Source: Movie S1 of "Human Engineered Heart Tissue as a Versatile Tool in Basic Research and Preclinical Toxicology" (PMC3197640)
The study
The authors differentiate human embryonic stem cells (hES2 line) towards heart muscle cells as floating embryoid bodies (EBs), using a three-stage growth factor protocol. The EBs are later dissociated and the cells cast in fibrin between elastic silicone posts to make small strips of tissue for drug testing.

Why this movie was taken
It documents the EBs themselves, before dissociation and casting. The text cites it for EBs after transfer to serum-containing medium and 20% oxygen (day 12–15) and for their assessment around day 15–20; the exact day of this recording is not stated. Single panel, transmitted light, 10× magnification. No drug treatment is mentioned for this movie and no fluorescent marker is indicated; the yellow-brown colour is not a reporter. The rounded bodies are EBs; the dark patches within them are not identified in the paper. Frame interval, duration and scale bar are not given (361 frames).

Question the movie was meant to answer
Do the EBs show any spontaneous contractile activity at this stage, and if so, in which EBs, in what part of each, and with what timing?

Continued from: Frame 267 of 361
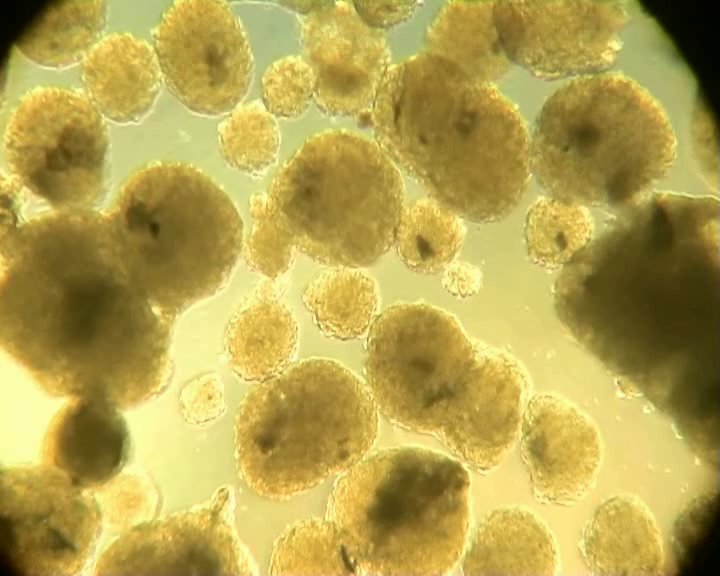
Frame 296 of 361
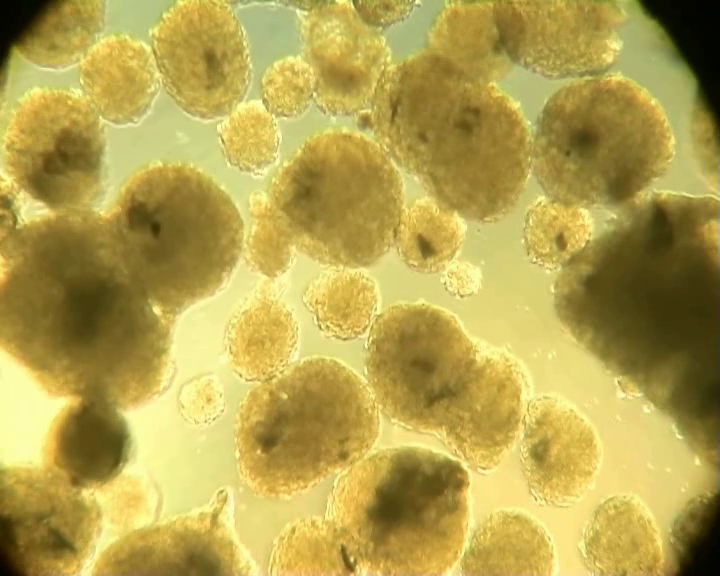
The embryoid body with several small dark spots contracts for the fifth time. It keeps a nearly straight flank facing the central large body through about frame 286. By 291 that flank draws inward and the opposite shoulder becomes more angular, leaving a shallow waist that is still present at 296. Its onsets, near 4, 75, 146, 217 and 287, are all about 70 to 71 frames apart, so its pacemaking patch is among the steadiest here.

The big central body contracts across the gap from about frame 284, peaks near 288 and has relaxed by 296. It began about three frames earlier, but its own interval is about 85 frames, so the two are simply coinciding.

Earlier, the oval body and the body against the dense mass finish relaxing by about frame 275, and the small tapering body tightens from about 270 to 283. Near the end the large body beside the pair begins its fourth contraction at about 294, the body abutting the fused cluster begins another at about 295, and the cluster itself just starts to move at 296. The two-lobed pair and dark-patch body stay at rest.

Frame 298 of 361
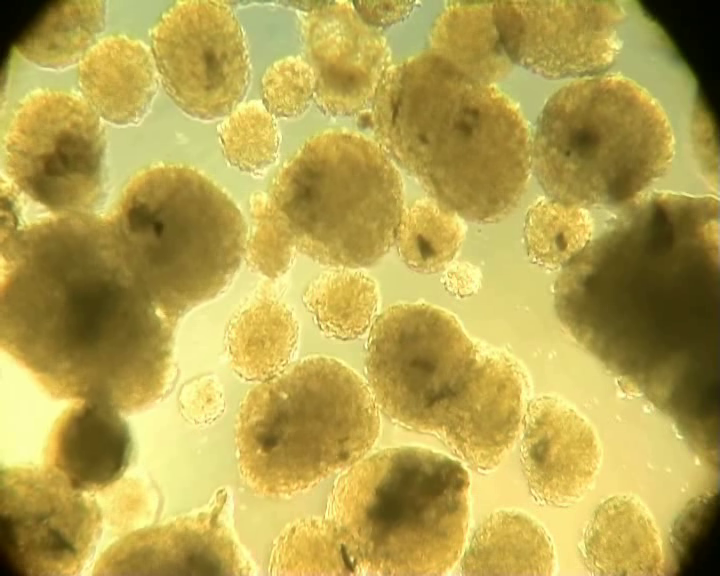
The large fused cluster is now in its fourth contraction. Its upper lobe, the notch below it and the attached dense sphere began to move at frame 296, and by 298 they have covered most of their excursion toward the centre of the field, while the small loose body beside them stays in place. As before, the fast rise probably reflects one wave of excitation through coupled cardiomyocytes that drags the passive tissue with it.

The onsets fall near frames 66, 149, 218 and 296, so the intervals are about 83, 69 and 78 frames. That fits one dominant pacemaking group that fires slowly but less evenly than those of the two-lobed pair or the body with several small dark spots, whose intervals vary by only a few frames. Without the frame interval, this cannot be converted to a rate. The muscle patch remains unlocated because the lobes travel together.

The body abutting the cluster is contracting at the same moment, drawing its dark patch toward the cluster. It has often done this with the cluster at rest, so the overlap is probably chance. The body with several small dark spots is still partly drawn in, and the pair is at rest.

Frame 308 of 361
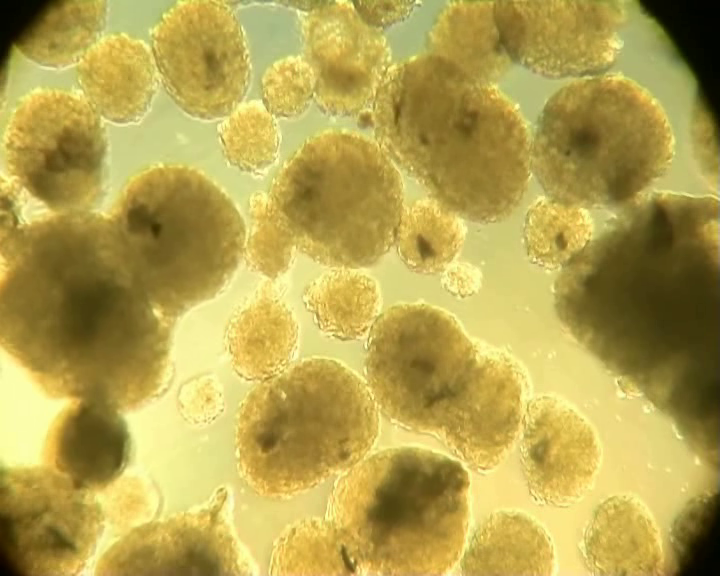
The large fused cluster peaks and then relaxes, nearing the end of a fourth contraction-relaxation cycle. Its upper lobe, the notch and the attached dense sphere are furthest displaced near frame 302, then slide back from about 303, with roughly a third of the displacement left at 308, while the small loose body stays put. The course again repeats the earlier cycles, so the same cardiomyocyte patch probably shortens each time, then releases as calcium is cleared and stretched passive tissue recoils.

The body abutting the cluster's upper end peaks and relaxes over almost the same frames, its dark patch moving toward the cluster and then away. In this cycle the two bodies beat together, but most of its beats fell while the cluster was at rest, so the apparent reciprocal movement is better explained by its own rhythm of about 56 frames, with some strain passed across the contact.

The large body beside the two-lobed pair also reaches its fourth peak near frame 301 and starts to recoil. The body with several small dark spots has relaxed by about 300. The pair and dark-patch body stay at rest.

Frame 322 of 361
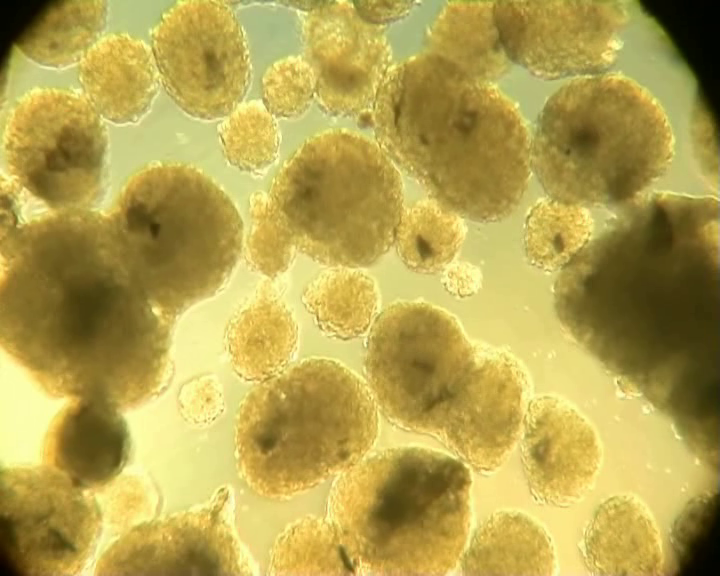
The dark-patch embryoid body contracts for the fifth time. Its patch is drawn toward the corner facing the two-lobed pair from about frame 310, the contraction is near full by 315 and holds to about 319, and it has begun to recoil by 322. The onsets, near 19, 93, 166, 238 and 310, are 72 to 74 frames apart, a steady rhythm that fits one cardiomyocyte patch with its own pacemaker. The smaller body against its far flank again moves exactly with it, so those two are either electrically joined or one drags the other.

The two-lobed pair starts its fifth contraction in the last frame or two, as the dark-patch body relaxes. In the first cycle the order was the other way round, with the pair leading.

The large body beside them finishes recoiling from its fourth twitch, and its facing shoulder then shifts slightly as the pair begins. That late change is probably passive strain across the contact, since its own intervals are nearly 90 frames. The fused cluster settles toward rest.

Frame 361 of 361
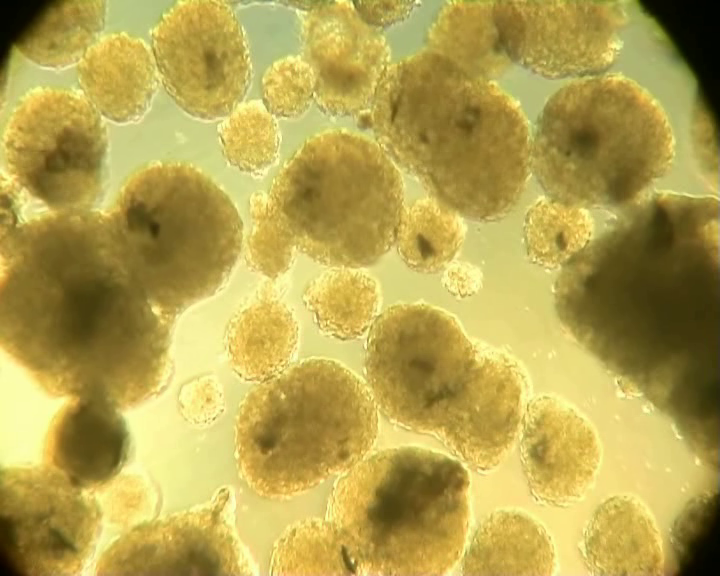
The two-lobed embryoid body completes its fifth beat. Its waist is narrowest and its ends furthest apart near frame 327, it has relaxed by about 335, and it stays at rest to the end. Five onsets 77 to 80 frames apart establish a steady slow rhythm, and the shape change points each time to muscle acting across the junction between the lobes.

The dark-patch body has relaxed by about frame 324, completing its fifth cycle. The oval body twitches on its own from about 345 to 357. It has slipped from about 7 frames behind the pair to about 24 behind, although the two touch, so its pacemaker is slower and not captured by the pair.

The body against the dense mass beats from about 330 to 345, the small tapering body from 333 to 346 and the body abutting the fused cluster from about 350, recovering by the end. The body with several small dark spots begins a sixth contraction at about 358. The fused cluster rests, as expected from its intervals.

Spontaneous beating is therefore general among these bodies, with local pacemakers of slightly different period. Deformation alone cannot map their muscle or exclude mechanical influence between touching bodies.

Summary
These embryoid bodies are mixed aggregates in which cardiomyocyte patches probably fire from their own pacemaking cells. Calcium release shortens the sarcomeres, and the cohesive tissue is dragged along until calcium is cleared and it recoils. That mechanism is known from other work; the movie shows only the deformation.

Most bodies beat repeatedly. Typical twitches rise in about four to seven frames, peak briefly and have largely recoiled within about 13 to 15. The fused cluster started near frames 66, 149, 218 and 296, with the loose body beside it staying put. The two-lobed pair started near 8, 88, 167, 245 and 321, each time narrowing at its waist and lengthening by about 3%. The dark-patch body started near 19, 93, 166, 238 and 310; the oval body near 15, 96, 179, 262 and 345; the large body beside the pair near 29, 119, 207 and 294; the central body near 30, 115, 199 and 284; and the body with several small dark spots near 4, 75, 146, 217, 287 and 358. Between beats the bodies return to nearly the same positions and form.

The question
Largely answered. Spontaneous contractile activity is clear in most bodies in view, large and small, including those above, the body against the dense mass and the body abutting the cluster. Even the small loose body twitched twice, near 91 and 261. The dense mass and a few of the smallest bodies show no convincing beat, though opacity or small size could hide one.

Each rhythm is slow and mostly steady, with intervals from about 56 frames (body abutting the cluster) to nearly 90 (large body beside the pair); the cluster's vary most, 69 to 83. Different periods make the phases drift, so there is no common beat. Location is resolved only in part: the pair's force probably acts across its waist, while the cluster moves almost as a unit. Rates cannot be given without the frame interval.

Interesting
1. Touching does not make bodies beat together. The oval body slipped from about 7 to about 24 frames behind the pair, and the dark-patch body went from trailing the pair by 11 frames to leading it by about 11. I am confident of this drift. It argues against effective electrical coupling across these contacts, perhaps because muscle does not reach the surface there. Calcium imaging with staining for gap junctions would test it.

2. A few neighbours do move in step: the small body on the pair's inner lobe, the smaller body against the dark-patch body, and two bodies bridged by a strip of tissue at the field edge. Fusion may have built one excitable tissue, or an active body may simply drag a passive one. The synchrony is certain, its cause is not. Calcium or voltage imaging, then cutting the bridge, would separate these.

3. The body abutting the cluster beats about every 56 frames, usually while the cluster is at rest, and shifts only slightly when the cluster beats alone. Its apparent reciprocal movement near frames 70 and 300 is mainly its own beat coinciding. Whether stretch from the cluster ever shifts its timing is open; confidence in any influence is low. A longer recording with a known frame rate, comparing its intervals with and without a cluster beat, would decide.

